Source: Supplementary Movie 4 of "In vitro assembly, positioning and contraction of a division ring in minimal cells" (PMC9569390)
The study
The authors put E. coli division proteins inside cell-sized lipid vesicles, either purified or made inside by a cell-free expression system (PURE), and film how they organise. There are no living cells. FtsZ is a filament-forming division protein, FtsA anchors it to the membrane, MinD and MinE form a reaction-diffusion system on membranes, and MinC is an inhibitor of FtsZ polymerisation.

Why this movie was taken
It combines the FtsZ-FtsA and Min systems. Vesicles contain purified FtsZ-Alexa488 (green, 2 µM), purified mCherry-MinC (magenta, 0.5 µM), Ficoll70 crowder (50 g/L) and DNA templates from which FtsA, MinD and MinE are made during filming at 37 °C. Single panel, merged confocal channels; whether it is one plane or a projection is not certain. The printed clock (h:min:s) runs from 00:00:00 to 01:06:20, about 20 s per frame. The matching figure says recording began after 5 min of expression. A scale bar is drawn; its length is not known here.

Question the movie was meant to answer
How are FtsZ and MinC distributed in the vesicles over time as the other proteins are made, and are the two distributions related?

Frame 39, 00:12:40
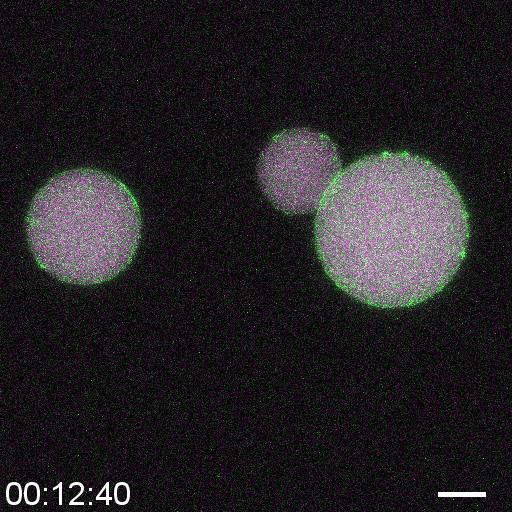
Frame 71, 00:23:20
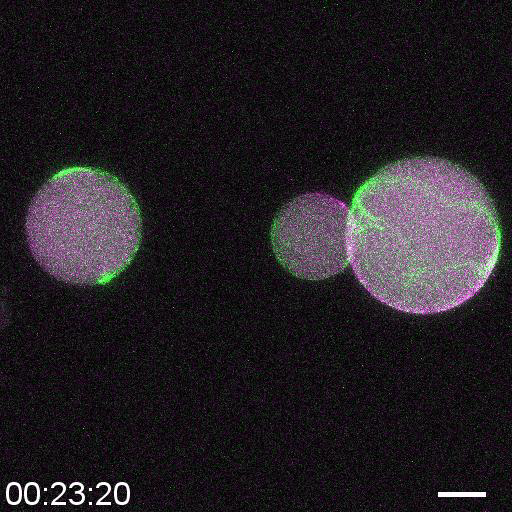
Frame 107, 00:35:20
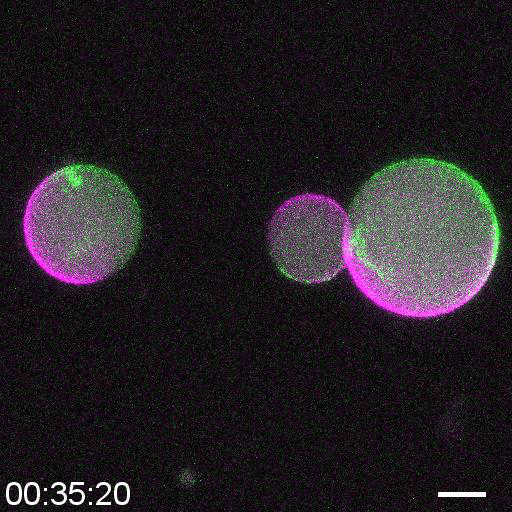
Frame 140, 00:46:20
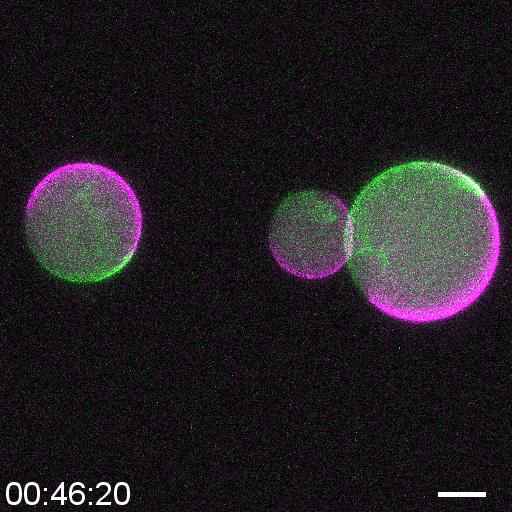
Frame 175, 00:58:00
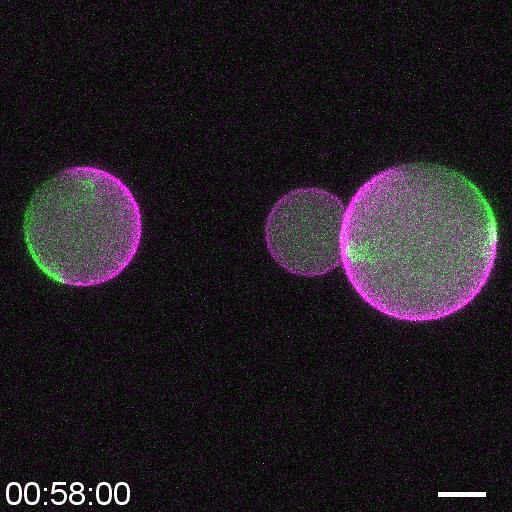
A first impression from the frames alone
The FtsZ loop lasts while MinC alternates between two sides and breaks as MinC starts circling. Frames show strands becoming one apparently closed loop (frames 74 to 91), with MinC alternately inside and outside it. The loop is distorted at frames 97 to 103 and reduced to clusters by 107 to 109, when MinC caps move around the rim. Established: a standing oscillation has a time-averaged MinC minimum, while a rotating wave averages out along its path. Inference: the wave mode, not just the presence of Min proteins, decides whether a ring can be held. Cause and order remain open, because loss of the loop could itself alter the wave.

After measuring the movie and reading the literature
FtsZ loop lost around when Min waves circle
In one of the three artificial vesicles in this movie, a loop of the bacterial division protein FtsZ lasts about six minutes while an inhibitor wave flips from side to side, and is lost around the time the wave starts circling; the paper already reports this, and the movie does not show which change causes the other.

FtsZ builds the bacterial division ring, and MinC, carried by the MinD/MinE wave, takes FtsZ filaments apart. In one of three vesicles in this movie, FtsZ strands gather into an apparently closed loop by about frame 74. It holds until about frame 91 and is reduced to rim patches by frame 106. An enclosed loop is detected in 15 of 18 frames at 74-91, 4 of 14 at 92-105 and 0 of 20 at 106-125, though that count depends on the threshold.

The wave change is real. A 20 s interval barely resolves a 46 s period, so alternation might be an undersampled rotation. Following the direction and strength of the MinC imbalance, I find that it moves along a line through weak states until about frame 102 (axis ratio 0.14-0.20) and opens into a circle over frames 99-109 (0.39 rising to 0.67).

Cause is untested: nothing here changes the wave mode independently of the loop. The order is mixed. In the largest vesicle loop completeness falls at frame 95, the wave turns at 103 and the longest gap jumps at 106. The loop therefore weakens before the switch and is finally lost after it. In the left vesicle the wave turns at 76 and two FtsZ patches weaken only at 89 and 107. Two vesicles with different orders do not fix a direction. The proposed mechanism, that circling evens out time-averaged MinC, was not seen: the averaged rim profile was no flatter under circling. Projection and sparse sampling make that a weak test.

Rising FtsA is a serious rival. With FtsA and no Min proteins, bundles dissolve in several vesicles of Movie 3, later and with more ftsA DNA, and the authors name this possibility. Against loop loss as a necessary trigger, Min without FtsZ also passes from pole-to-pole to travelling waves. None of the five other movies opened shows a loop breaking at a mode switch. Movie 2 shows a ring lasting about half an hour under alternating MinC.

The finding is not new. Fig. 3c shows this vesicle with the phases labelled, Supplementary Fig. 5f shows a short-lived case, and the text says only pole-to-pole oscillations support stable rings. The time-average argument is in an earlier paper. What remains is the timing, from one vesicle of each order, which needs faster imaging of many vesicles. I score it low.

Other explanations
A. Rising FtsA destabilises FtsZ bundles whatever the Min mode (about 25% as the main cause; may contribute). For: in Movie 3, FtsA only, thick bundles fade to a diffuse membrane signal in several vesicles by frames 150-175 (50-58 min of recording after 20 min incubation); the authors raise it in peer review. Against: 5 nM ftsA there, 2 nM here, and loss is later; smaller vesicles keep bundles to the end; my ridge index shows only a modest fall in the largest (0.56 to 0.43) and no consistent fall across vesicles. No Min-free control at 2 nM ftsA was available.
B. Loop weakening first, releasing the wave into circling (about 15%). For: completeness falls 2.7 min before the switch in the largest vesicle; the authors propose that bundles act as a separator against travelling waves. Against: reverse order in the left vesicle; final loss comes after the switch; the switch occurs without FtsZ.
C. Aliased rotation misread as alternation (under 5%). For: period near two frames. Against: low-amplitude crossings and axis ratio about 0.15.
D. Projection or vesicle rotation hiding the loop (under 5%). Against: the long front strand disappears and is not seen again in frames 106-114 or the averages to 121.

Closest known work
Nearest: PMC9569390 (source, opened in part): same vesicle, same claim. Left over: only the timing of loop weakening against the mode change.
PMC9177070 (opened in part): standing-to-travelling transition in droplets set by the MinD/MinE balance; states that travelling waves give a homogeneous and standing waves a minimum time average. Same mechanism as the reader's inference; no FtsZ loop.
PMC9262947 (opened in part): FtsA-FtsZ in antiphase with planar, spiral and standing Min waves; no loop breaking at a mode switch in the passages read.
PMC6823393 (opened in part): cell-free Min in liposomes changing mode; FtsA-FtsZ bundles on flat membranes less affected by MinDE waves, without MinC, than short filaments.
PMC4215534, PMC8155659: abstract openings only.

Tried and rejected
Hole test with low thresholds or 3-frame means: fires on the bare rim and misses real loop frames, so not evidence of closure; an earlier version scored frames 59-65 and 105 as closed. Angular completeness test: fails as a closure test, kept only for timing. Ridge index: 35-50 before 101, 24-26 at 104-110 in the largest vesicle, but not a loop measure in the left. Time-averaged MinC/FtsZ correlation first came out +0.45 under circling because of the contact with the small vesicle; without that sector it is negative. Movie 7 script failed once; mode scores for Movies 5 and 7 mix static pattern, drift and noise, so ring survival by mode could not be counted.

